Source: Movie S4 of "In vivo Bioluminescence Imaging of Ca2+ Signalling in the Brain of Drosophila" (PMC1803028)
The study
The authors express the bioluminescent calcium reporter GFP-aequorin in chosen neurons of the Drosophila brain and count the photons it emits, for up to hours, in living flies with the brain exposed. No excitation light is needed.

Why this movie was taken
The main input from the antennal lobes to the calyx of the mushroom bodies is cholinergic, so the authors apply nicotine (100 µM) to the brain. GFP-aequorin is driven by OK107-GAL4 in the mushroom body neurons (Kenyon cells), which have cell bodies and calyx located dorsally and posteriorly, and vertical and medial lobes located anteriorly. Light is emitted when the reporter binds calcium; it is shown in pseudocolour, 0-5 photons/pixel, on black. Single panel, whole-brain view. Each frame sums 60 s of light and is shifted by 10 s from the one before, so neighbouring frames overlap; playback is 60 times faster than real time. No clock, scale bar or structure labels are visible in the two frames seen, and the moment of nicotine application is not stated.

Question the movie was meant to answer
Does calcium-dependent light emission in the mushroom bodies change after nicotine, and if so when, where and for how long?

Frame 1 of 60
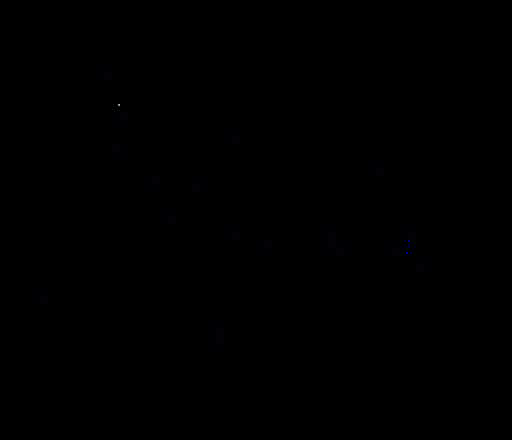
Kenyon cells, about 2,000 per hemisphere in *Drosophila* (PMC4273437), are the intrinsic neurons of the mushroom body, a centre for olfactory learning. Their dendrites receive input in the calyx, close to their cell bodies in the dorsal posterior brain, and their axons run forward to the vertical and medial lobes. Projection neurons from the antennal lobes release acetylcholine onto these dendrites, where it opens nicotinic receptors. The resulting depolarization should admit calcium through voltage-gated channels, and some calcium may also pass through the receptors themselves. Bath-applied nicotine bypasses the odour pathway and can drive these receptors directly, though it may also excite other cholinoceptive neurons upstream. OK107-GAL4 places GFP-aequorin in the Kenyon cells; each reporter molecule emits at most one photon on binding calcium, then stays spent until recharged with coelenterazine.

At present the Kenyon cells appear to be at rest, with cytosolic calcium too low to drive much emission. A full minute of counting shows only a few isolated events, and neither calyx nor lobes stand out. This fits the sparse, low spontaneous firing known for Kenyon cells, and in other flies with the same reporter these cells showed no basal or oscillating calcium signal without a stimulus (PMC4596083). The display probably leaves pixels with a single photon dark, so true silence is somewhat overstated, and the few events may be detector noise. This looks like a pre-response baseline, but the frame cannot show whether nicotine has already been added.

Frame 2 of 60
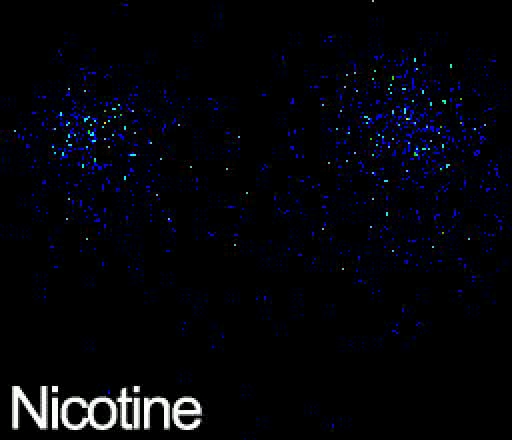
Kenyon cells in both hemispheres have now entered a high-calcium state, consistent with nicotine opening their receptors and the depolarization recruiting voltage-gated calcium channels. GFP-aequorin, nearly silent before, now emits from two broad clusters, one on each side of the midline, as a "Nicotine" caption appears. Consecutive windows share 50 s, so if they are contiguous, most of these extra photons arrived within about 10 s. That would suggest a near-synchronous population response, as expected from a bath-applied agonist rather than sparse odour coding.

Emission is densest dorsolaterally, probably from the calyces and cell bodies, where cholinergic input arrives. Sparser photons toward the midline and ventrally could come from axons in the lobes, or be light scattered by tissue. One hemisphere's cluster is wider, perhaps through unequal drug access, exposure or reporter loading. The frames cannot separate direct action on Kenyon cells from excitation of their cholinergic inputs, nor show which compartment responded first.

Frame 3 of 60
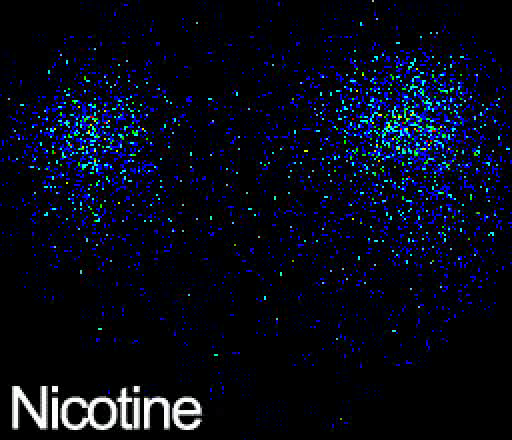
Nicotine is still driving calcium up in the Kenyon cells of both hemispheres, so the previous frame caught only the leading edge of the response. This window gains just 10 s of new light, yet displayed emission has grown more than fourfold. The display exaggerates that growth because it probably hides pixels holding a single photon, but the new 10 s still appear richer than the 10 s before, so emission was probably still accelerating. Acetylcholinesterase does not break down nicotine, so receptors can stay activated until they desensitize. Sustained depolarization probably keeps voltage-gated calcium channels open. Aequorin's steep calcium dependence exaggerates the rise in light.

Each hemisphere keeps the same dorsolateral peak, now with a few pixels near the top of the photon scale, supporting the calyx and cell bodies as the strongest source. Ventral and medial emission has also increased, without resolving into distinct lobes. That fits axons joining the response, but scattered light from a brighter source would look similar, so spread from calyx to lobes remains unproven.

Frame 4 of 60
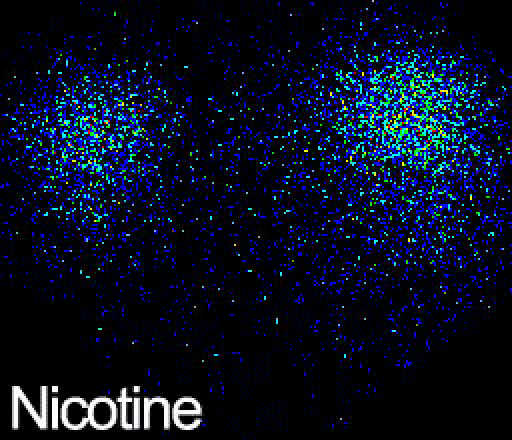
Kenyon cells in both hemispheres are still releasing calcium-dependent light, so nicotine's effect outlasts the initial surge. Each 60 s window still holds nearly all the earlier response and loses only quiet baseline, so the denser image proves continued emission, not a still-rising calcium level. The proportional gain looks smaller than in the previous step, hinting that the response is no longer accelerating; receptor desensitization or reporter consumption could contribute, but neither can be separated here.

The hemispheres now diverge further: the stronger one gains more, and its dense core broadens dorsally beyond the earlier peak. Kenyon cell bodies surround the calyx there, so calcium may be rising in more somata after the dendrites, through spreading depolarization or drug penetration. More counts from a single source, or slight brain movement, could also produce this. The other side intensifies largely in place. Ventral and medial emission rises modestly, still without resolvable lobes.

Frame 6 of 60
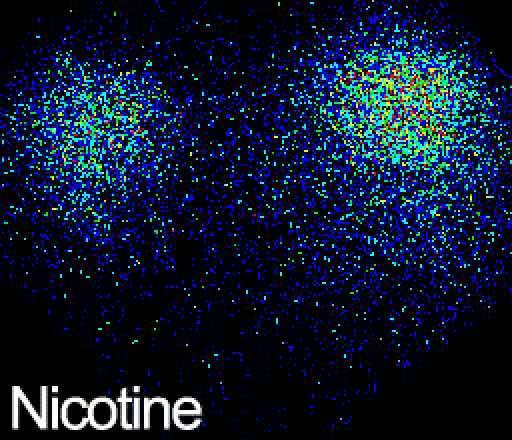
Kenyon cells keep calcium high through roughly the first 50 s of the response. Pumps and exchangers should clear calcium within seconds once entry stops, so sustained light implies continuing influx, probably through nicotinic receptors and the voltage-gated channels they recruit, perhaps with release from internal stores. Each new 10 s of light has been about as large as the one before since the second step, so emission levelled off early and the image brightens mainly because the window is still filling. Pixels at the top of the scale are clipped, so a further rise inside the densest core could be hidden.

The stronger hemisphere fills into a compact core and now shows almost twice the light of the other. On both sides the newest light arises more dorsally than the first photons did. In other flies given a lower nicotine dose, the calyx peaked first, at about 9 s, and the cell bodies a few seconds later (PMC4596083), so recruitment of the dorsal cell bodies after the calyx dendrites is a plausible reading, although slight brain movement could also shift the light. The lasting imbalance argues for a difference in drug access, reporter loading or optical exposure rather than only a delayed start. Ventral emission rises on both sides, but is still too diffuse to assign to the lobes.

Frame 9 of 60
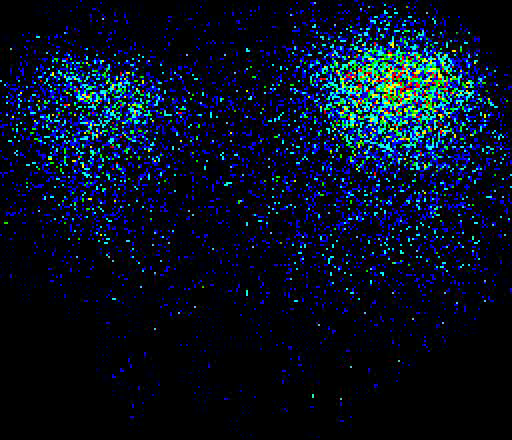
Kenyon cells have passed the peak of their first response, and calcium-dependent emission is now falling, though it has not stopped. The summed light rises to a maximum when the window holds the response's whole first minute, then drops by more than a third in two steps. Part of that drop is the loss of the early surge, but the new light arriving in each 10 s also falls to less than half, so emission itself declines about a minute after onset. Nicotinic receptors may be desensitizing and calcium being pumped out, but spent aequorin could dim the light even with calcium still high. The fall coincides with the disappearance of the caption, after about a minute; this would fit washout of a brief application, but the movie does not show that nicotine was removed.

The decline is uneven. Emission thins most in the weaker hemisphere and ventrally on both sides, while the stronger hemisphere keeps a dense dorsal core. The early surge thus probably included more ventral light, from calyx or axons, and the later emission comes more from dorsal cell bodies. Because both sides shift dorsally, slight brain movement is an alternative.

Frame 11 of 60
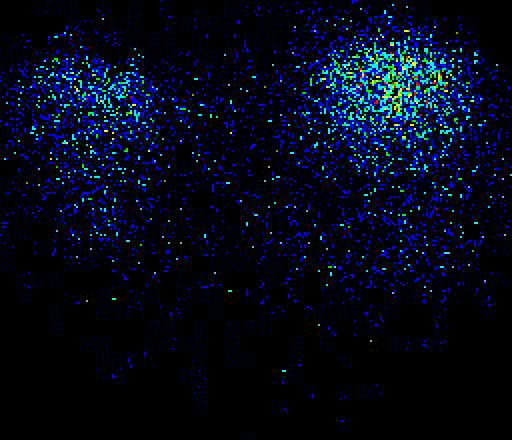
Kenyon cells are coming down from the nicotine response, but calcium remains high enough in some of them to keep spending aequorin. The present minute begins about 40 s after onset and no longer contains the initial surge, so the light left is a real tail of the response. Each step loses more photons than it gains, and the decline is progressive.

The two hemispheres now fall in parallel. Calyx and cell-body light drops by about 40% on each side, and the stronger side stays roughly twice as bright even as its core loses most of its near-maximal pixels. Similar fractional decay suggests that the same recovery processes act on both sides, probably receptor desensitization and calcium extrusion with some reporter consumption, and that the asymmetry concerns the size of the signal more than its timing. Both dorsal clusters hold their position, giving no sign of continuing brain drift. Ventral light thins much less than the dorsal light, so it is unlikely to be only scatter from the dimming core; calcium in another compartment, perhaps the axons, may be recovering more slowly.

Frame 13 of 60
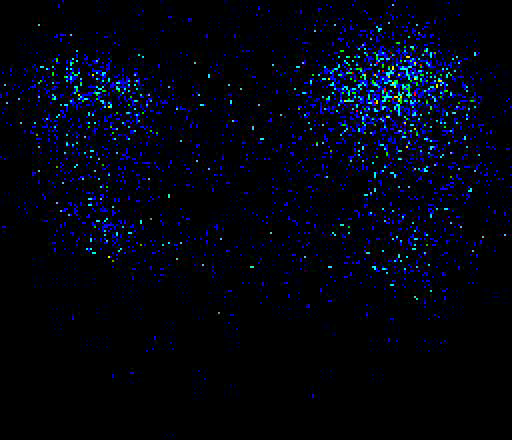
Most Kenyon cells continue to return toward baseline, but some still have enough calcium to drive emission. This window begins about a minute after onset, so nicotine's effect outlasts the first minute. The calyx and cell-body clusters lose about half their light on both sides without shifting. The stronger hemisphere keeps a sparser core with only a few near-maximal pixels, as expected if calcium entry is waning through receptor desensitization and pumps are clearing the remainder, though spent aequorin would look the same.

Ventral emission behaves differently: as the light around it fades, a small cluster stands out in each hemisphere, separated from the dorsal one by a dimmer gap. In the weaker hemisphere this cluster brightens by about a third, and in the stronger one it holds level. Scatter from the dimming core should fade with it, so a separate source is likely, probably Kenyon cell axons in the peduncle or lobes. Because spent reporter can only dim a region, the brightening means that calcium is newly rising there or staying high enough to recruit more photons each minute. The counts are too low to name the compartment.

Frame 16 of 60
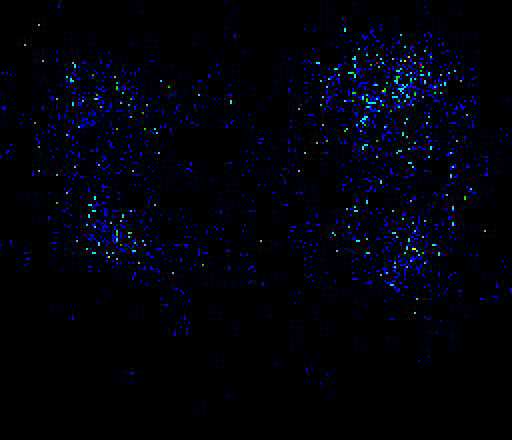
Calcium-dependent emission now follows opposite courses in two parts of the labelled network. The dorsal calyx and cell-body regions keep fading at each step in both hemispheres, with only a few near-maximal pixels left in the stronger core. The ventral clusters instead brighten on both sides, by roughly a fifth in the weaker hemisphere and by half in the stronger one, and in the weaker hemisphere the ventral cluster now stands out at least as clearly as the dorsal one.

Every window lasts one minute, so a denser cluster means a higher rate of emission, here at about 90 to 150 s after onset. This is a true ventral rise rather than slow decay or scatter, and it looks like the start of a delayed response separate from the first. Kenyon cell axons in the peduncle or lobes are the likely source, with calcium entering through presynaptic channels or released from internal stores. OK107-GAL4 also labels some neurons outside the mushroom body, which remain possible. Dorsally, recovery cannot be told from reporter depletion.

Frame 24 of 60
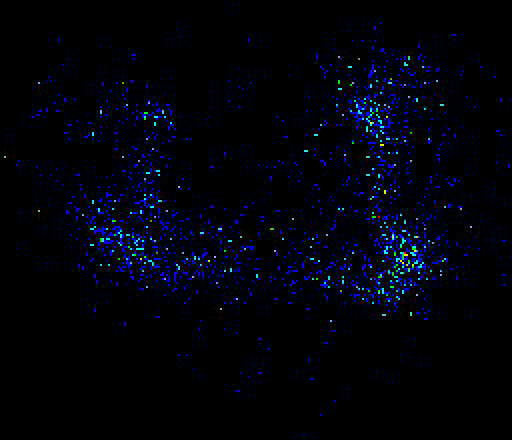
A second phase of the response has emerged in the Kenyon cell axons while the cell-body and calyx region recovers. In each hemisphere, GFP-aequorin emission now traces an L: a narrow column rising from the ventral cluster and a band running toward the midline. This matches the vertical and medial lobes, and the ventral cluster is probably where they meet, near the end of the peduncle. The light is new, since no counting time is shared with the previous window, which puts it almost three minutes after onset.

The junction brightened first, then the column and medial band filled in; the weaker hemisphere's column lagged. The compact spot topping each column is the vertical lobe tip. It lies medial and ventral to the early dorsal core, clearly so in the weaker hemisphere, so the first response came from a separate source, as expected for calyx and cell bodies. Slow nicotine penetration could delay the lobes, but in a companion fly potassium chloride lit the calyx region and medial lobes together, so slow access alone is less attractive. In another companion fly treated with thapsigargin, which empties the endoplasmic reticulum of calcium, nicotine still evoked the first phase but left only a faint trace of the lobes. Release from internal stores in the axons is therefore a likely contributor, perhaps triggered by local synaptic or modulatory signalling. Reporter depletion cannot create this rise.

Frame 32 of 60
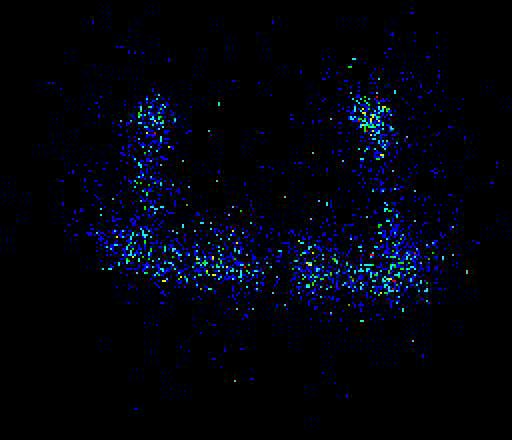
The second phase is still building in the Kenyon cell axons, and calcium-dependent emission is shifting toward the far ends of both branches. If windows are contiguous, this light arrived about four to five minutes after onset. The vertical lobe tips brighten on both sides, and the medial lobes fill to near the midline, leaving a narrow dark gap between hemispheres. Meanwhile, the stronger junction loses its compact peak and diffuse dorsal light thins, consistent with continued decline in the calyx and cell bodies.

Action potentials travel these axons in milliseconds, so conduction cannot explain a shift over minutes. Calcium probably builds locally, through slow drug access, presynaptic channels or recurrent signalling among lobe neurons. Reporter spent at the junction could exaggerate the shift but not brighten the tips. The stronger vertical lobe now has a dim middle stretch, perhaps reflecting regional differences or depth. The weaker hemisphere has largely caught up, which favours delayed recruitment over permanently poor reporter loading there.

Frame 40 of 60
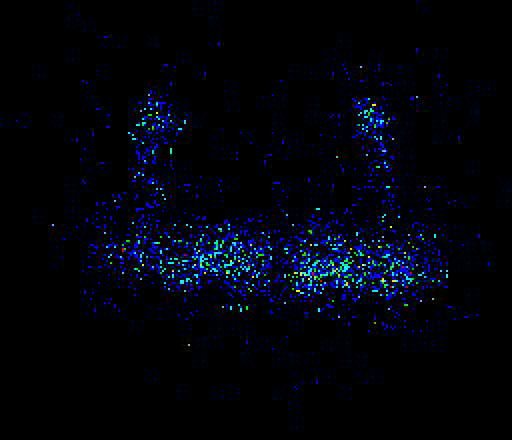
The second phase is now dividing between the two axon branches: calcium-dependent emission has grown in the medial lobes to a plateau while the vertical lobes decline. This light was collected about five and a half to six and a half minutes after onset and shares none with the previous note. The vertical lobe tips went on brightening for the first half of this interval, reaching their maximum about five minutes after onset, then lost roughly half their light on the stronger side and somewhat less on the weaker. The stronger hemisphere's medial lobe intensified first, the other followed, and both now form dense bands beside a still darker midline. My earlier shift toward both branch ends now holds only for the medial branch.

In adult flies, α/β and α′/β′ Kenyon cells send axons into both lobes, whereas γ axons stay medial (PMC4273437). Late γ recruitment could therefore explain the split. In companion flies of the same study, viewed closer, the authors assign the delayed response to α′/β′ lobes first, then γ, then α/β, and the first switch has this same form. Branch-specific calcium entry, modulation or drug access remain possible here, because the individual medial lobes are not resolved. Spent reporter could dim the vertical lobes, but cannot brighten the medial ones.

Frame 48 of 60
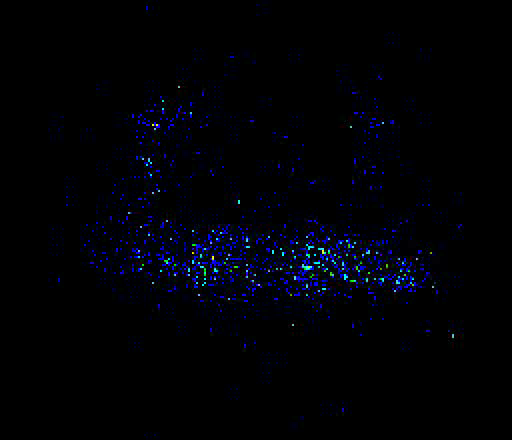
The second phase is now subsiding throughout the Kenyon cell axons, with calcium-dependent emission lasting longest in the medial lobes. The vertical lobes fade first, while the medial bands hold briefly before losing their densest pixels. If windows are contiguous, this light comes from about 6.8 to 7.8 minutes after onset, with none shared with the previous note. The fall is therefore a real drop in new emission, and the medial growth I described earlier has ended.

The hemisphere with the denser medial lobe has lost almost all its vertical-lobe light; the other keeps a sparse column and tip. Medial light plus a small cluster near the junction fits γ axons, which bend medially at the heel, and modestly favours late γ recruitment, though β and β′ branches could contribute. Receptor desensitization and calcium extrusion probably drive the decline, but spent aequorin could produce it too. The midline gap is less distinct, though too few photons arrive there to show spread between hemispheres.

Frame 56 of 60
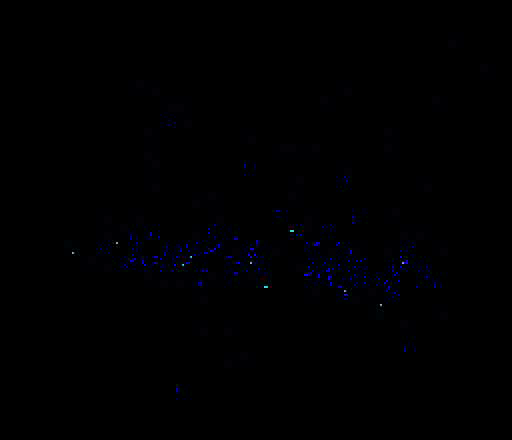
Kenyon cell axons are now close to the end of the second phase, with weak calcium-dependent emission confined almost entirely to the medial lobes. If windows are contiguous, this light comes from about 8.2 to 9.1 minutes after onset and shares none with the previous note. The vertical columns empty first and small clusters at their tips outlast them, then those disappear too, while both medial lobes thin in parallel to mostly low-count pixels.

The two hemispheres now look alike, so the earlier asymmetry did not persist into recovery. The midline gap has reopened, which suggests that its earlier filling was overlapping light from the medial tips rather than activity spreading across. The last medial light still fits γ axons, but β and β′ branches cannot be excluded. Desensitized nicotinic receptors and calcium extrusion would produce this decline, as would spent aequorin. Discharging the remaining reporter with saturating calcium would help separate them.

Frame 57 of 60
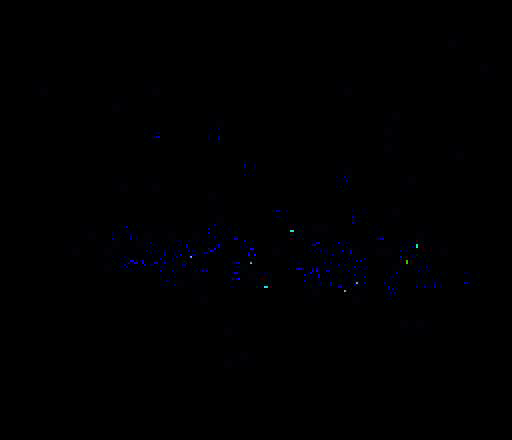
Kenyon cell axons still emit weak calcium-dependent light along the medial lobes, with no sign of renewed activation. This window shares 50 s with the last, so most of the pattern is the same light counted again, yet the displayed light falls by nearly a quarter in this one step. The new 10 s therefore bring far less than the 10 s they replace, and emission is decaying rather than lingering at a steady level. Both medial bands become patchier, and in one hemisphere the link between the band and the cluster near the junction thins. A few pixels there could be counting noise rather than a compartment recovering first.

The vertical lobes and the calyx region contribute only isolated photons, much like the first frame, whereas the medial lobes remain recognizable. Recovery there is therefore incomplete more than eight minutes after onset. Slow calcium clearance or weak residual entry could sustain this tail. Its low level may also reflect spent aequorin.

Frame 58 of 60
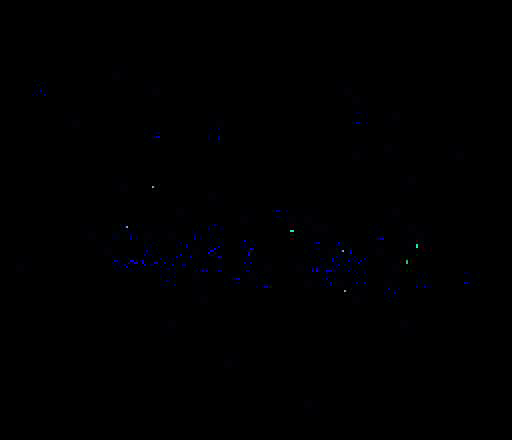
Kenyon cell axons continue to recover, and calcium-dependent emission in the medial lobes is now low enough that both bands are breaking into patches. If windows are contiguous, this step swaps the oldest 10 s of light for 10 s of new light. The net thinning on both sides therefore means that fewer photons arrive now than a minute earlier, so the residual tail I described is still decaying rather than holding at a plateau. Both lobes lose light together, as expected from waning calcium entry and extrusion throughout the axons, or from spent reporter.

The few brighter pixels that remain near one junction and close to the midline are probably mostly the same photons counted again, so they do not identify persistently active axons. Scattered single events dorsally change place without forming a column or cluster, giving no sign that the vertical lobes or calyx have been re-engaged.

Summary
Kenyon cells receive cholinergic input on calyx dendrites and send axons into the vertical and medial lobes. Nicotine can open their receptors directly; calcium entry, probably partly through voltage-gated channels, then makes GFP-aequorin emit. Times below count from the first light in frame 2. Shared photons between frames confirm that each window lasts 60 s and advances 10 s without gaps.

The cells were nearly silent in frame 1. Calcium then rose within about 10 s in both hemispheres, mainly in the calyx and cell-body region. Emission levelled off within about 20 s, its newest light moved dorsally, and it fell sharply about a minute after onset, as the caption disappeared. The dorsal light kept fading over the next two minutes, in parallel on both sides. Meanwhile ventral clusters near the lobe junction began to brighten, from roughly one to two minutes. By 3-4 minutes, calcium was high in the axons, outlining both lobes. The vertical lobe tips peaked at about five minutes and then declined, while the medial lobes peaked at about 5.5-6.5 minutes. By frame 58 (8.5-9.5 minutes), only weak, patchy and still decaying medial light remained. Receptor desensitization and calcium extrusion probably drove recovery, but spent reporter would also dim the light.

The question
The movie answers this partly. Calcium-dependent emission clearly rises with the Nicotine caption: frame 1 is nearly dark, and frames 2-7 show a strong bilateral response. It comes first from the calyx and cell-body region (frame 6, fading by frame 16), then from the lobes (frames 16-40), and lasts at least nine minutes, with a weak medial tail in frame 58. The early dorsal source lies apart from the later vertical lobe tips, so the two phases come from different places, although calyx and cell bodies are not resolved from each other. The exact latency is uncertain because the moment of drug arrival is not marked independently. The display probably hides single photons and clips the brightest pixels, so it sharpens the onset and flattens the peak. True calcium duration is also uncertain because aequorin is consumed. Without a vehicle or receptor-blocker control, the movie cannot show that nicotine acts directly on Kenyon cells; bath-applied nicotine probably excites other neurons too (PMC4596083).

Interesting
Axonal calcium rises minutes after the calyx and cell-body response (frames 6, 16, 24). I am confident of the order. Slow drug access alone is a weak explanation for the delay, since potassium chloride lit calyx and medial lobes together in a companion fly, though potassium and nicotine may spread differently. In a companion fly given thapsigargin, the first phase remained and the lobes showed only a faint trace, so release from the endoplasmic reticulum is the leading candidate for the second phase. What triggers that release after minutes is unknown. In another study, a brief lower dose gave a medial-lobe peak within about 10 s (PMC4596083), so dose or recording conditions may matter. Focal nicotine on calyx or lobes, tetrodotoxin, and knockdown of store-release channels in Kenyon cells would help separate these.

Medial lobes outlast vertical lobes (frames 36-58). The difference is clear. Late γ recruitment is plausible, and closer views of companion flies were assigned by the authors to α′/β′, then γ, then α/β. Here β and β′ branches are unresolved, and no distinct final α/β stage can be seen. Expressing the reporter separately in γ, α/β and α′/β′ cells would test it; a final saturating-calcium discharge would measure unspent reporter in each lobe.

The hemispheres begin unequal but converge. One side shows about twice the light of the other through the first phase (frames 6-13), but only about a third more by frame 40 and almost the same by frame 48. Because both sides rose and decayed together in the first phase, unequal drug access or optical exposure of the calyx region seems likelier than a delay there; fixed loading differences would have to be confined to that region. Confidence is moderate. Repeats across flies, with GFP fluorescence measured per side and a co-applied dye to track access, would show whether it is biological.

